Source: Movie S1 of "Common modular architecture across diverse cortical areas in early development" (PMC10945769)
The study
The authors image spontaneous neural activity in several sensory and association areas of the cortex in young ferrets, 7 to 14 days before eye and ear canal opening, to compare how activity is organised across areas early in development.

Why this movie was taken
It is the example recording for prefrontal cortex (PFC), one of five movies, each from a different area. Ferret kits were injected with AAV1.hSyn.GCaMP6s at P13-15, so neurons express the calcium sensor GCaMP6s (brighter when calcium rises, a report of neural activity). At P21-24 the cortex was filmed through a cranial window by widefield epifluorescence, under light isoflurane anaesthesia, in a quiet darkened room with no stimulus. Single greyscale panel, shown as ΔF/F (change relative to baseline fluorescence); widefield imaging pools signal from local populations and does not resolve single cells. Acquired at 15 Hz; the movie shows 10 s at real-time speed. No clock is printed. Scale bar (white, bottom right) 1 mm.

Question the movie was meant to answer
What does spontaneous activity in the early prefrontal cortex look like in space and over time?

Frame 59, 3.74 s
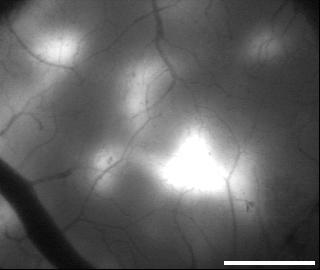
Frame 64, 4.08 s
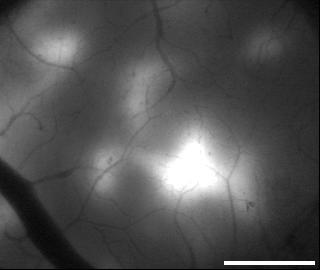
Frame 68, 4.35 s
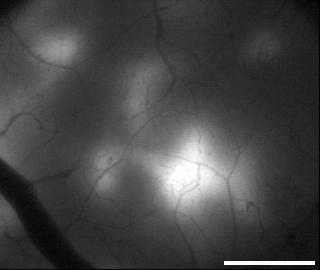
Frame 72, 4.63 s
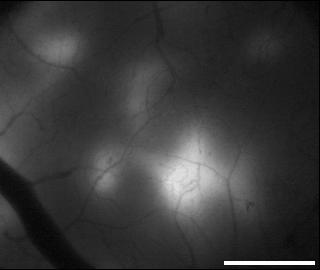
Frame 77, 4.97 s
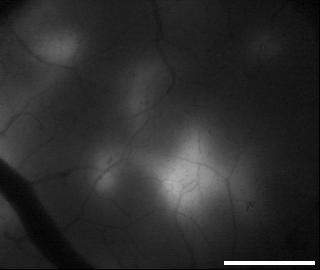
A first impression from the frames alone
The sharply excluded notch later fires as a compact module of its own. Seen in frames: from about 3.4 to 5.4 s, a small dark notch with steep borders sits directly below the bridge, beside the strongest firing of the movie. In the fifth ensemble the small late population (from about 9.05 s, clear at 9.39 s) appears, within my reading precision, at that same place, while the bridge and central base are dark. The notes describe both but do not connect them. The match means the notch contains labelled, excitable neurons and is not a hole in GCaMP6s expression or vessel shading. Inference: its silence beside saturating neighbours was functional (suppression or missing drive), and it may be a module that competes with the bridge and central base. Late recruitment after those neighbours went quiet fits release from competition, but one occurrence cannot show it.

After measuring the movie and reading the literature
A silent gap later lights up alone
In one recording from young ferret prefrontal cortex, a small spot that looked dark between two strongly active patches lit up once as a patch of its own about five seconds later, as expected where neighbouring patches take part in different activity patterns.

What cannot be decided comes first: these movies cannot say whether the dark spot was suppressed or merely not driven. That needs many events at this site, or single-cell recording.

In this prefrontal recording a dark bay lies between a small active patch on a vessel branch and the large central population. The first reader proposed that the same spot later fires as its own module. That is correct, for one site and one late firing. Vessels moved by at most one pixel, and the late patch, 0.25-0.28 mm wide, is centred about 0.1 mm or less from the darkest line of the bay. It switches on between frames 137 and 139. The site goes from the lowest 2% of the field in the strong events to the top 3% in the last.

Details need correcting. The bay is present from 1.6-1.8 s, not 3.4 s. It is open below, fading into a wide quiet region. Its silence is only partly measurable: full-strength firing would have displaced the darkest line in the second event, but weak firing, or even near-late-strength firing at the third event's peak, could hide in the neighbours' glow.

The late firing shows labelled, excitable tissue, so the bay is not a gap in sensor expression. Release from competition does not follow. The spot was also silent in the first and fourth events without the bridge or base firing. Base brightness peaked 5.2 s before the late onset, and another patch of the late ensemble rose about 0.4 s earlier. Evidence on competition is mixed. The last map opposes the third more than 99% of random shifts, and 3 of 8 event pairs across the five movies pass 5%. Yet 5 of 8 do not, and later patches landed in earlier troughs in 6 of 53 cases, as chance predicts.

One site in auditory and one in visual cortex also go from trough to peak: 2 of 4 other movies.

The paper already reports varying modules and negative correlations, lowest near 0.4 mm in prefrontal cells. Fig. S7c shows neighbouring prefrontal cell groups active in different events. The late centre is 0.35-0.38 mm from its nearest earlier active patches, somewhat under half the 0.92 mm wavelength. Lateral suppression has support in ferret visual cortex (PMC11109213), untested here. The finding is real, well localised and ordinary; only this particular site is unreported. The next step is its participation, with and without neighbours, in the full recording.

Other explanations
1. Effective lateral suppression caused the dark notch: about 45%, a version of the best explanation. For: spacing; opposition of maps in 3 of 8 pairs; known network behaviour in V1. Against: not tested here; 5 of 8 pairs show no clear opposition.
2. The site was simply not driven in E2/E3: about 45%, also a version of the best explanation and not separable from 1.
3. Specific release after bridge and base went quiet: about 7%. Against: silent in E1 and E4; 5.2 s gap; one occurrence.
4. Weak sensor expression or vessel shading: rejected, under 3%. The site later rises 22.6 levels.
5. Motion or refocus: rejected, under 3%. Shift at most 1 px.
6. Scattered light from the lower late ensemble: rejected. Separate round peak with its own onset about 6 frames later.
7. Hidden weak firing in the notch: not excluded.

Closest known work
Nearest: PMC10945769 (source, opened). Same tissue, age and method; Fig. S7c shows neighbouring PFC cell groups active in different events, and Figs 2A and 3D show negative correlation at this distance. Left as new: only this one site in Movie S1.
PMC11109213 (opened, passages): ferret visual cortex before eye opening; optogenetic evidence for local excitation with lateral suppression. Differs in area and in testing the mechanism.
PMC12160389 (opened, passages): ferret visual cortex at 50 Hz; active modules shift within events and follow repeated sequences. Differs in area; I saw no passage on a silent gap.
PMC8654369 (opened, one passage): inhibitory neurons in ferret visual cortex show positive and negative correlated domains. Differs in cell type and area.
PMC11795307 (opened, passages): modular spontaneous activity in PFC and other areas over three weeks. Differs in its developmental question.

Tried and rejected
The first event detector returned nothing because of a bug. Its replacement gave candidates in all movies including noise (43 peaks in one S1 event), so I used hand-picked events and traced nine sites: besides the main one, two were clear flips and one weak; the other five were not. The detector flagged (146,174) at frame 41 as early firing of the notch; surrounding sites rise similarly and no peak is seen there, so it is a diffuse change. My first statement that a burst of late amplitude would certainly have been seen was too strong; graded injection narrowed it. My first statement of little opposition between maps was also too strong; the shift test found it in this movie. One registration script failed and was redone. The core saturates (255, about frames 34-67), the notch does not. No identical consecutive frames in the main movie.

